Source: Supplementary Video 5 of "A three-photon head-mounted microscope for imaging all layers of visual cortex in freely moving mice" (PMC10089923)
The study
The authors build a 2-g head-mounted three-photon microscope with remote focusing and on-board detectors, and use it to record neurons in layers 4 and 6 of visual cortex while mice explore a linear track. Arena LEDs are timed to switch on only between line scans.

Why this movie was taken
It shows imaging and behaviour with the arena lighting on or off. The mouse carries Cre in layers 4 and 6 (Scnn1a-Cre x Ntsr1-Cre) and Cre-dependent jGCaMP7f (green, brighter when calcium rises). The population is in layer 6; laser power 38 mW. Top left: imaging data denoised with DeepCAD, six neurons circled in colour. Top right: overhead visible-light camera view of the track, with head-mounted infrared LEDs labelled white (front), red (left) and green (right). Bottom: fluorescence traces of the circled neurons, matched by colour; the vertical red line appears to mark the current time. Trace scale bars 100% ΔF/F0 and 10 s. Played in real time; acquisition about 10.6 frames per second, field up to 300 µm wide. No clock is printed.

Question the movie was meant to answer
What do the image and the neurons' calcium signals look like as the mouse behaves with the arena lighting on and off?

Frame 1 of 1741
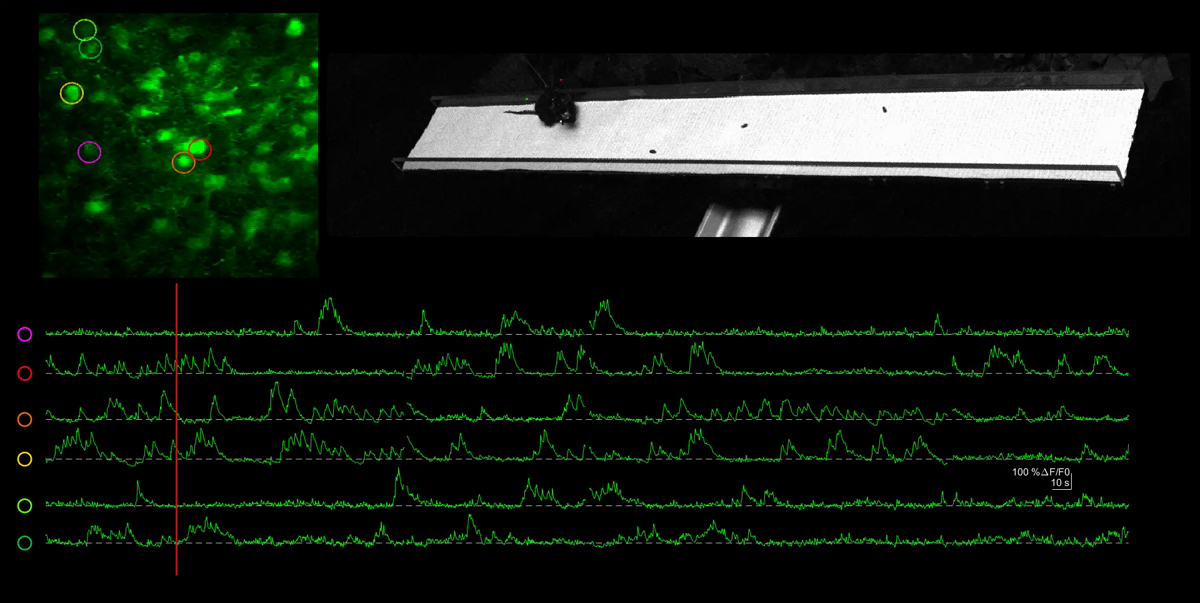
The cells here are layer 6 neurons of mouse visual cortex, most likely Ntsr1-Cre corticothalamic cells. In other work, these cells send axons to the visual thalamus, with collaterals to the thalamic reticular nucleus and up toward layer 4, so they can adjust the gain of the visual input that drives cortex. When a cell spikes, calcium enters through voltage-gated channels and binds jGCaMP7f, which brightens within a fraction of a second and dims as calcium is cleared. Plateaus lasting many seconds in the traces therefore probably reflect repeated firing rather than single spikes. The experiment asks whether these signals stay readable as the mouse moves freely in light and then darkness, when visual drive falls away but movement and arousal inputs remain.

At this moment the mouse is near one end of a lit track, and somata stand out against dimmer neuropil, with no obvious room-light contamination despite the illumination. The neurons are not firing together: the second and fourth traces show modest transients around the cursor, the third is falling from one, and the first and fifth lie near baseline. Bright cell bodies in the first group and faint ones in the second fit this, although resting brightness also depends on indicator expression. One frame cannot tie any cell's activity to light or movement.

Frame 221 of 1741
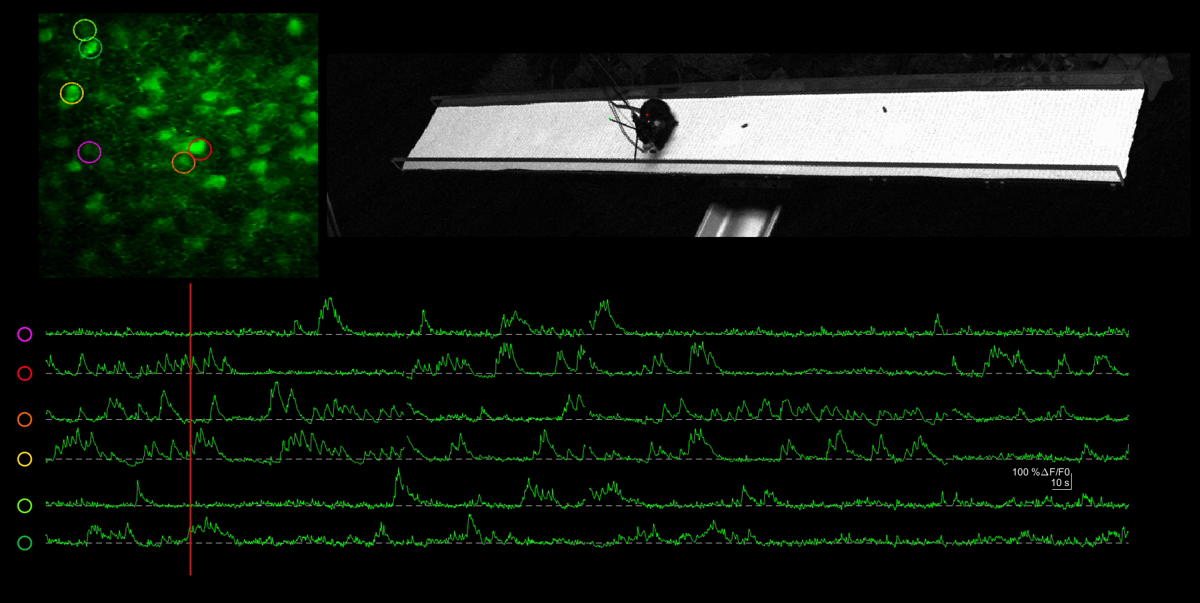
Activity is moving between individual layer 6 neurons rather than rising or falling across the whole population. The third-trace cell finishes its calcium transient and dims to baseline, while its close neighbour, the second-trace cell, keeps producing small repeated transients. Toward the end, the sixth-trace cell brightens from rest and the fourth-trace cell climbs again. The first and fifth stay quiet. A fifth-trace cell that stays dim beside the brightening sixth argues against a shift in focus or brightness across the field, so these changes probably reflect separate firing.

The mouse edges along the far wall, then turns toward the near side and slows. The late rises fall around this turn. In other work, layer 6 of visual cortex receives head-rotation signals via retrosplenial cortex, so vestibular input could contribute, but turning also changes what the mouse sees. The arena stays lit, so darkness cannot explain these changes, and one turn cannot separate the two inputs from coincidence.

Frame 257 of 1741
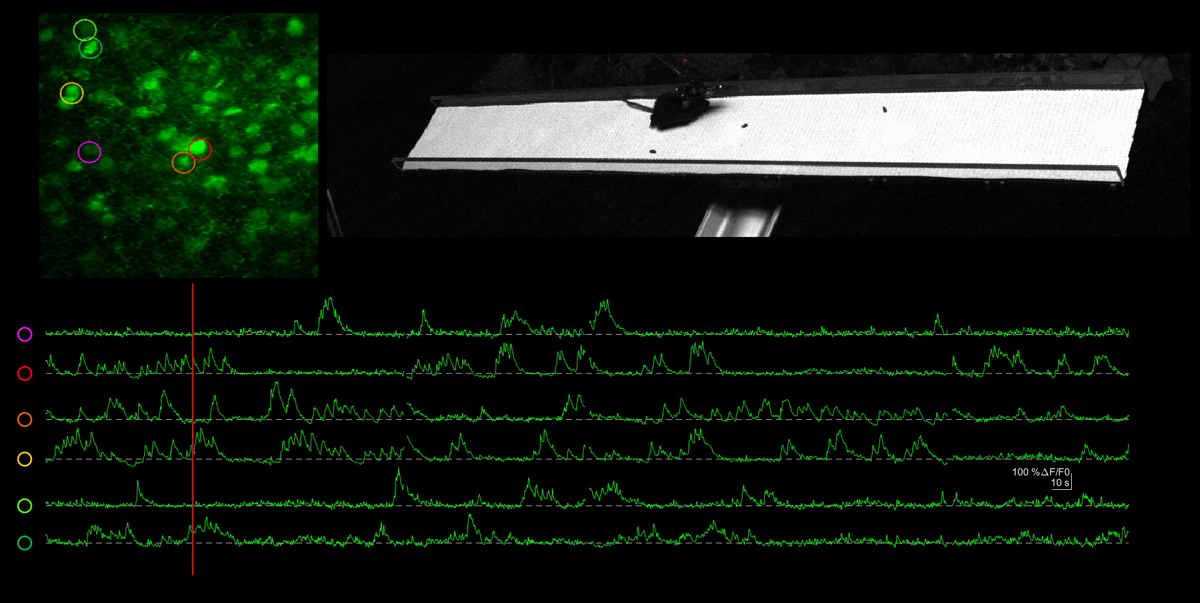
Activity stays confined to the same sparse set of layer 6 neurons while the mouse makes a fast left turn, but the balance within the set shifts. The head swings from facing the near edge to pointing along the track in under half a second. The mouse then slows, and its head lifts toward and over the far wall, as if it is exploring beyond the edge. In the half second or so after the turn, the second-trace soma brightens again, the fourth-trace soma fades from its recent peak, and the sixth-trace cell dips and then recovers. The first- and fifth-trace cells remain at baseline.

The quiet cells show that a quick head rotation under lights does not by itself drive every cell here, though it could still modulate some of them. The second cell's rise follows the turn closely enough to fit a vestibular or visual response, but that cell was already firing repeatedly, so one pairing cannot show it. The somata stay in their rings and change in opposite directions, so gross tissue displacement is an unlikely source of these differences.

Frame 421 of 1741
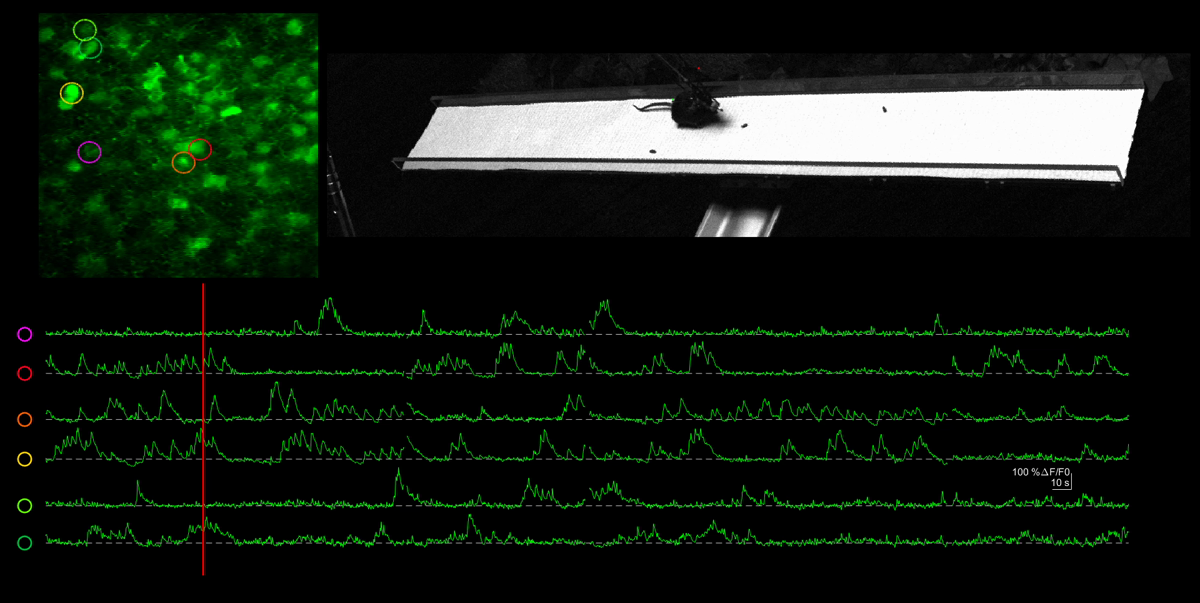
Layer 6 activity continues, shifting from cell to cell, while the mouse stays almost in place, so walking along the track is not needed to sustain it. Over about five seconds the fourth-trace cell brightens and stays bright, its trace climbing to a peak about a second before the cursor, probably because repeated spikes add calcium faster than the cell clears it. The second-trace cell fades through most of the interval to its lowest level so far, and the sixth-trace cell rises and partly falls again. The first- and fifth-trace cells stay quiet.

The mouse turns its head toward the near side, holds that pose for about four seconds, then begins turning again. The fourth-trace rise builds mostly during the still phase, so ongoing visual input or internal state could drive it; the lights remain on.

Several unringed profiles also brighten, some elongated, including a central cluster and a soma touching the sixth-trace cell. They come on one after another, mostly while the head is held still, so separate firing fits better than one posture-linked shift in focus, although small local shifts remain possible.

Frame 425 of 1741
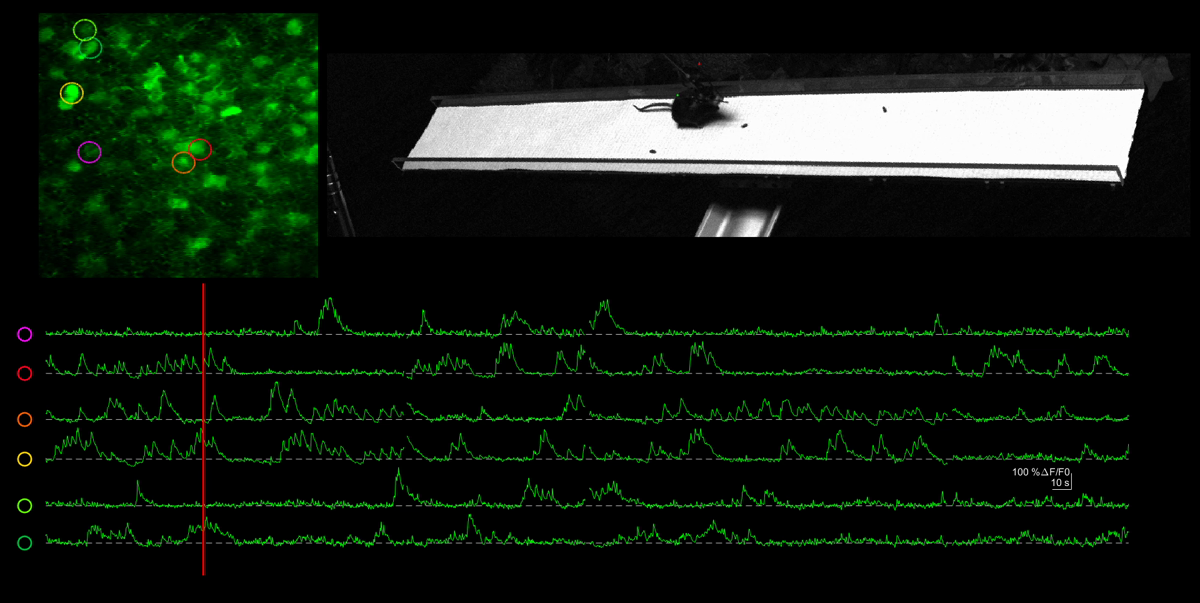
The recorded layer 6 neurons hold the same pattern of activity while the mouse starts its next head movement. Both side LEDs shift toward the far wall, with only a few degrees of turn toward the track axis, so the head is probably lifting or leaning as well as rotating, while the body barely moves.

The fourth-trace soma stays bright near its peak, and the first- and fifth-trace cells remain dim. This interval lasts only about an eighth of a second, one or two imaging frames. jGCaMP7f takes several tenths of a second or longer to dim, so the sustained glow mostly reports calcium from earlier firing. A neuron could already have changed its spiking with the movement without that showing yet, so the steady image does not rule out a vestibular or visual response.

The somata also keep their positions, with no sign of a field-wide tissue jolt as the movement begins.

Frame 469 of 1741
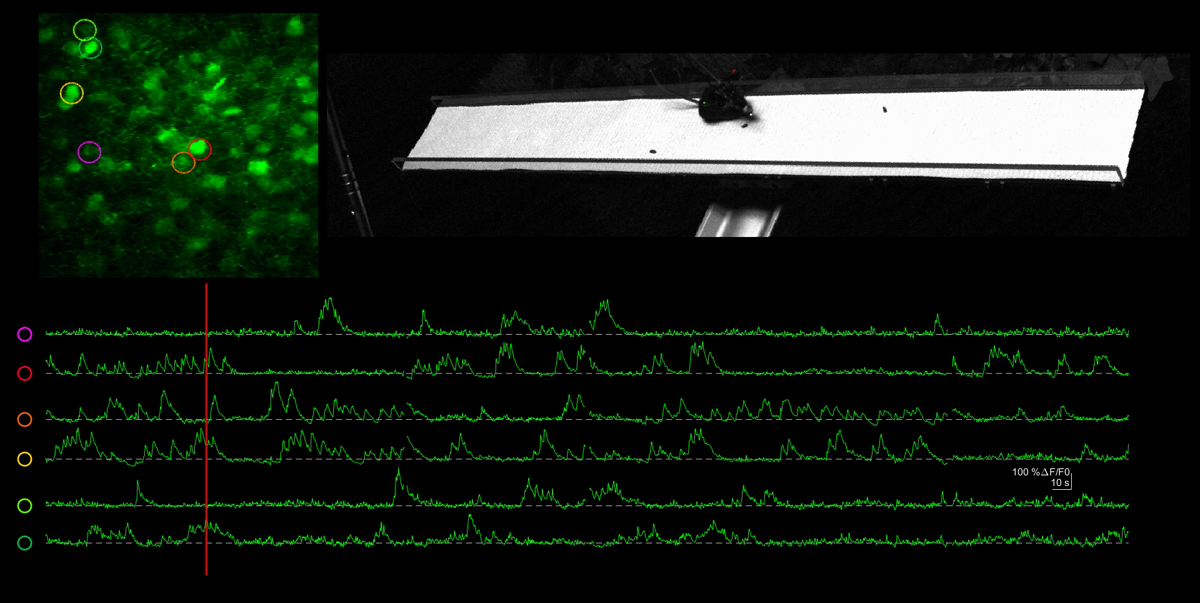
Calcium activity passes from the fourth-trace cell toward its neighbours as the mouse sets off along the track. The second-trace soma brightens within the first half second and stays bright, and its trace climbs, so that cell has probably fired a new burst. The fourth-trace cell eases down from its peak but remains bright. In the last second the sixth-trace soma also brightens, by about half, and its trace climbs in step to its highest point so far, while an unringed soma beyond the second-trace cell lights up. The first- and fifth-trace cells stay dim.

The mouse reaches forward along the far wall, then brings its hindquarters up and angles its head slightly toward the near side. The second-trace cell brightens early in this movement, which could fit a movement or visual input, but it was already firing repeatedly, so chance remains possible.

Several elongated profiles among the central cells fade smoothly over about a second and a half, as expected if they had stopped firing and were clearing calcium. A trace is measured from the same image as its soma, so it cannot exclude a small focal shift, but cells rising and falling in different places make separate firing likelier.

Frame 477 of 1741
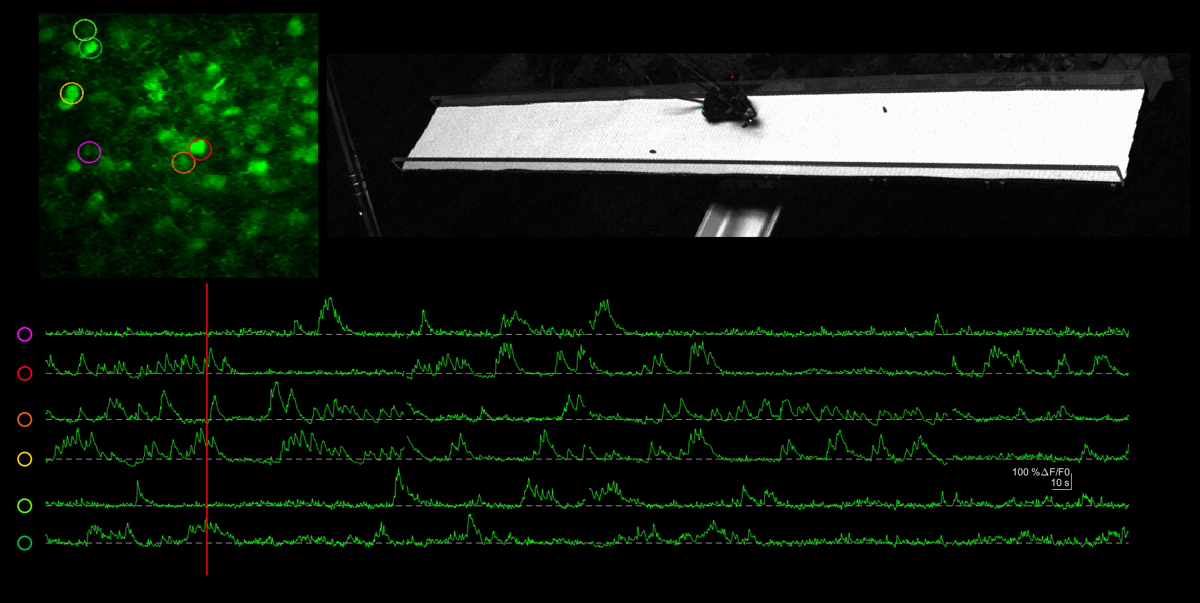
The layer 6 neurons stay in the same sparse active state through a brief head dip. The second- and fourth-trace somata remain bright, so calcium from their recent firing has not yet cleared, while the first- and fifth-trace cells stay dim. Only about a quarter of a second passes, too short for jGCaMP7f to lose much of its glow.

All three head LEDs shift toward the near side, and the front LED swings that way first, then recovers forward. The mouse is probably lowering its head toward the track, with a slight turn, while its body barely travels.

One compact spot among the unringed central cells, a soma and the profile touching it, brightens again by up to three quarters after fading earlier, while most other central profiles and the third-trace soma hardly change. Spikes can raise the indicator signal this quickly, and a change confined to one spot favours a burst there over a field-wide focal shift. It does accompany the head movement, though, so a local shift in focus remains possible.

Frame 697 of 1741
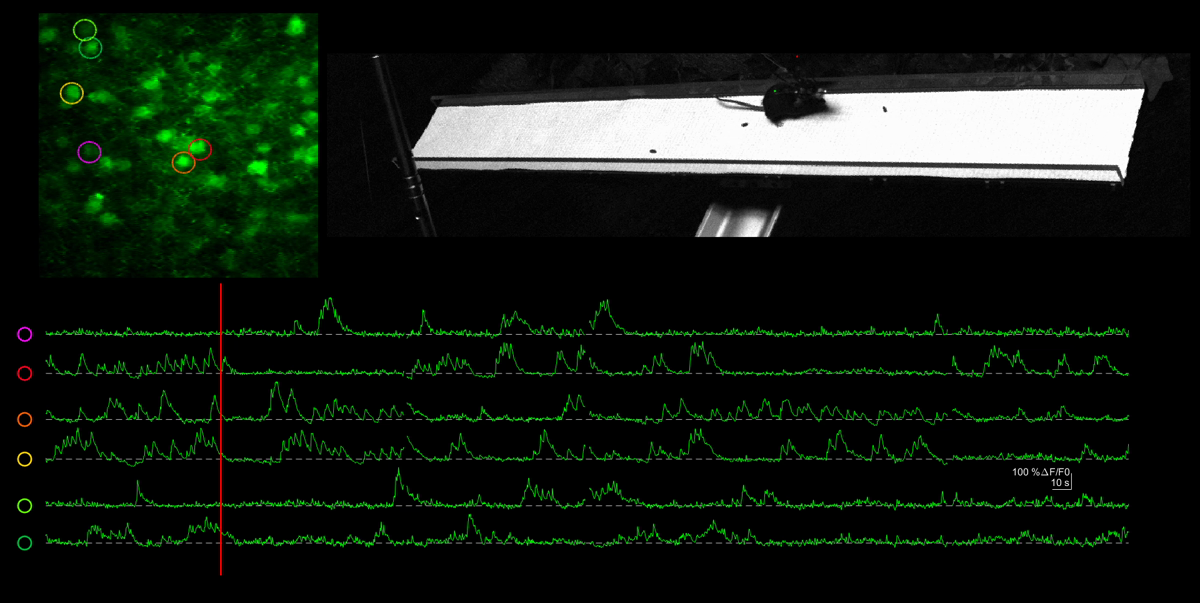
The second- and third-trace cells, close neighbours, fire in overlapping sequence. The second cell goes first, with its tallest transient of the movie so far, about a second and a half into the interval. While it is still near its peak, the third soma brightens from faint, and its trace rises to a sharp transient about four seconds in and then falls back. The second trace is already falling as the third climbs. The fourth cell adds a short transient and then dims, and all three decline toward the end, as expected if firing slows and calcium is cleared. The staggered peaks in touching somata argue against light spilling between them or a field-wide focal change, so these are probably separate spike bursts.

The mouse first raises its head from the dip and faces along the track, then stays nearly still for about four seconds before stepping forward. Both bursts begin around the realignment or early in the pause, so a new view, the preceding head movement or internal state could each contribute. The third cell's dimming overlaps the later walking, which does not visibly recruit the silent first and fifth cells. The arena remains lit, so darkness is still untested.

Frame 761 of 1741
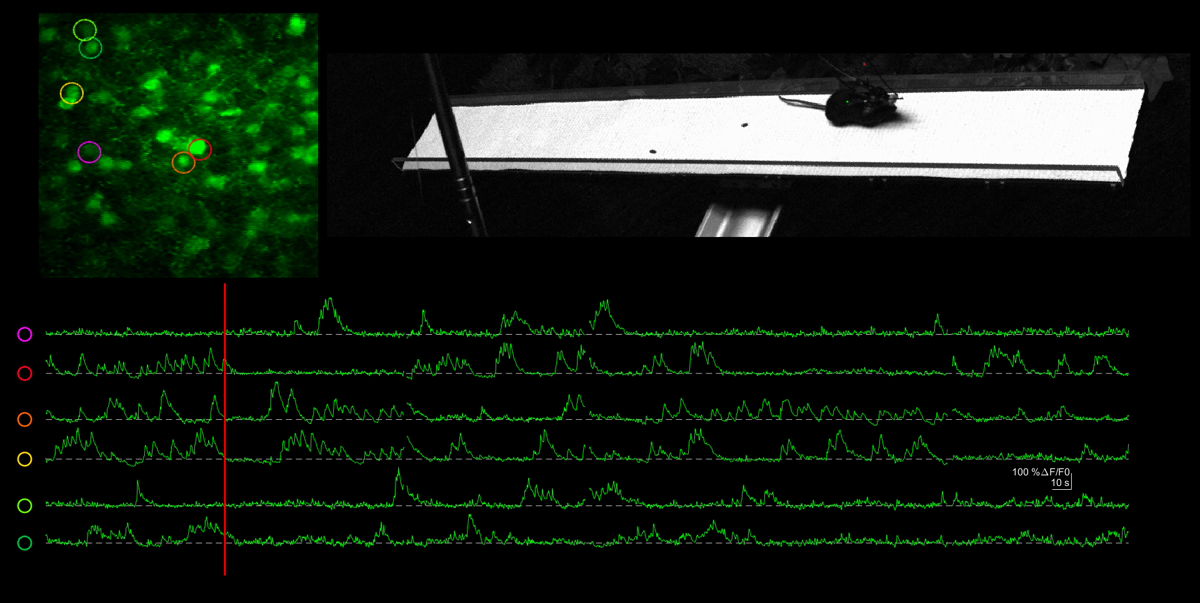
Calcium activity returns to the second-trace cell while most of the other recently active layer 6 neurons quieten. Just under a second in, its soma brightens within about a quarter of a second and stays bright, and its trace makes a modest transient, probably a short spike burst. Its neighbour, the third-trace cell, keeps dimming, and the fourth and sixth traces fall, although the fourth soma flickers around a low level. The first and fifth stay quiet. Late in the interval an elongated unringed profile also brightens abruptly. The second cell's rise against the general decline again favours separate firing, although focal shifts could affect single somata.

The mouse walks along the far wall, turning its head twice toward the near side and realigning after each turn. Walking and head rotation therefore do not sustain the ensemble's earlier activity, even in light. The second cell brightens just as the head realigns after the first turn, so it could be responding to changing views, head motion or internal state. A rod behind the mouse also swings late in this interval, but the soma is already bright by then, so the rod is unlikely to have triggered the rise.

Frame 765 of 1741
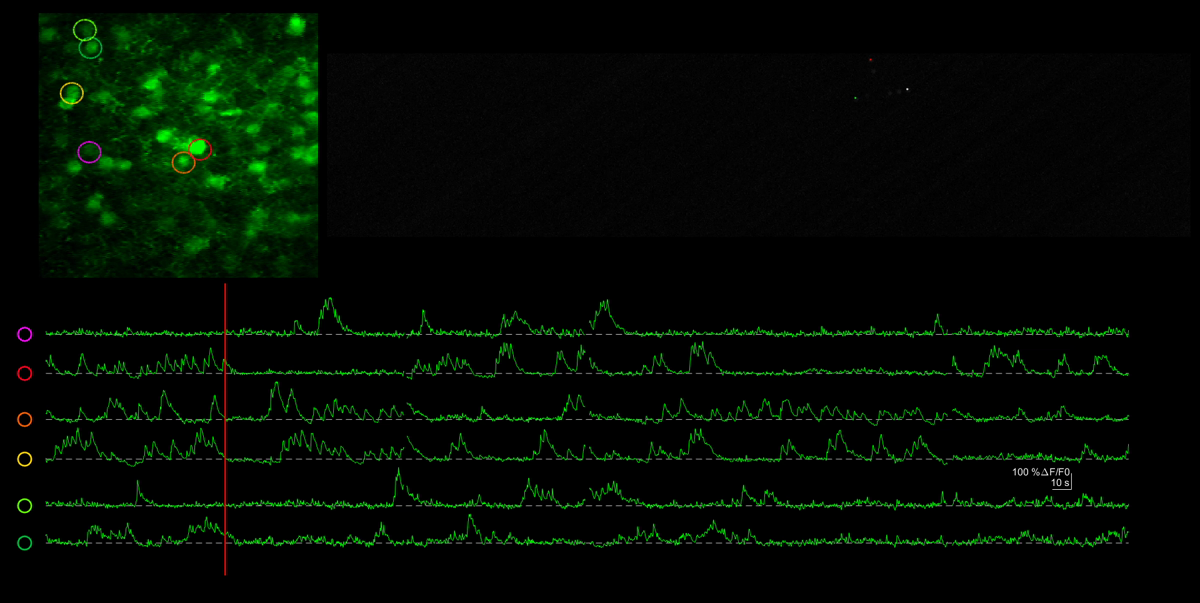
Visual drive to the layer 6 network has just been cut: the arena lights go off within about a tenth of a second, leaving only the infrared head LEDs visible to the camera. The mouse probably cannot see those LEDs, so its photoreceptors should now signal a sudden drop in light. In other work, that signal reaches visual cortex within roughly 50–100 ms, and jGCaMP7f needs further time to brighten.

The neurons show no clear response yet. The second-trace soma remains bright and the third and fourth keep a weaker glow, still reporting calcium from firing in the light, while the first and fifth stay dim. This is too early to say that darkness has no effect.

Neither the neuropil background nor the somata darken with the arena, which supports the earlier reading that room light adds little to the image. Later changes in these cells can therefore be read mainly as calcium. The mouse's head edges slightly forward around the switch, so movement input probably continues.

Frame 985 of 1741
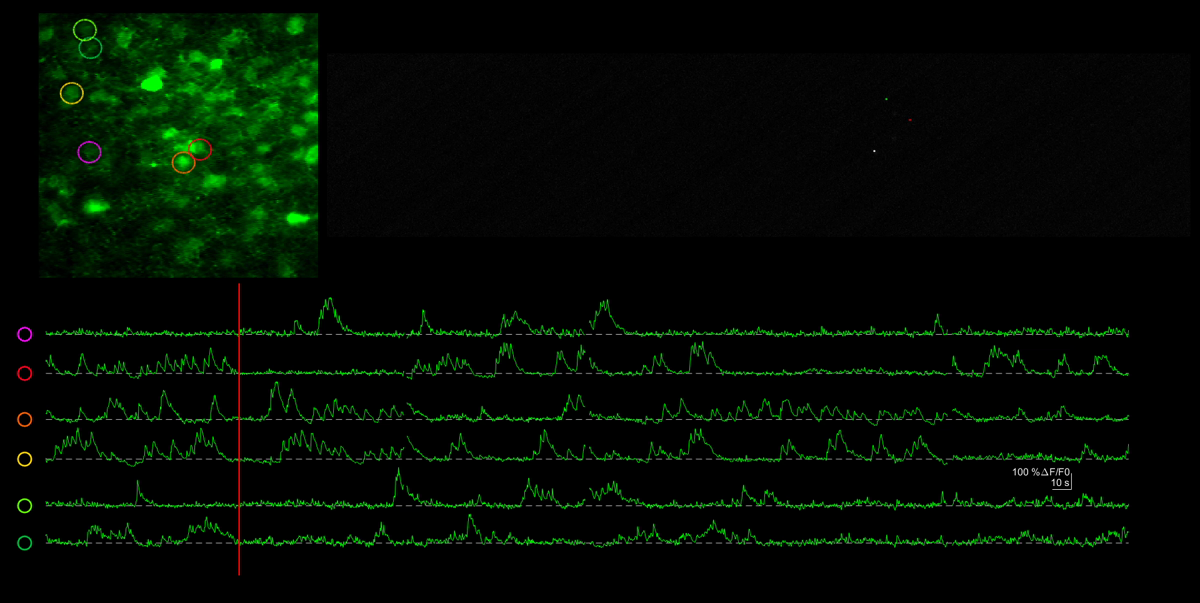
The layer 6 network redistributes its activity during its first seven seconds or so in darkness, rather than falling silent. The second-trace soma dims over about three to four seconds as its trace falls to baseline, as expected once firing stops and calcium clears. All six traced cells end near baseline; the third soma still glows, but its nearly flat trace gives no sign of a new burst.

Meanwhile, unringed neurons light up in turn. The first, in the corner opposite the fifth- and sixth-trace cells, starts just over a second after lights-off; a second, more central and already visible in light, brightens strongly from about two and a half seconds; and a third, on the near side of the first-trace cell, builds from about three to six seconds. All three stay bright through several head movements, which makes separate, sustained firing likelier than a focal shift. The third had also glowed at the start of the movie, so it is not active only in the dark.

The mouse takes a step, turns its head toward the near side, partly realigns, then turns again, reaches over the near edge and is rotating on to face back down the track. Loss of light could release these cells from inhibition, but head motion alone modulates most visual cortex neurons in mice rotated in darkness [PMC12541342], and arousal could also contribute. The traced ensemble was already declining before lights-off, so one transition cannot assign its silence to darkness.

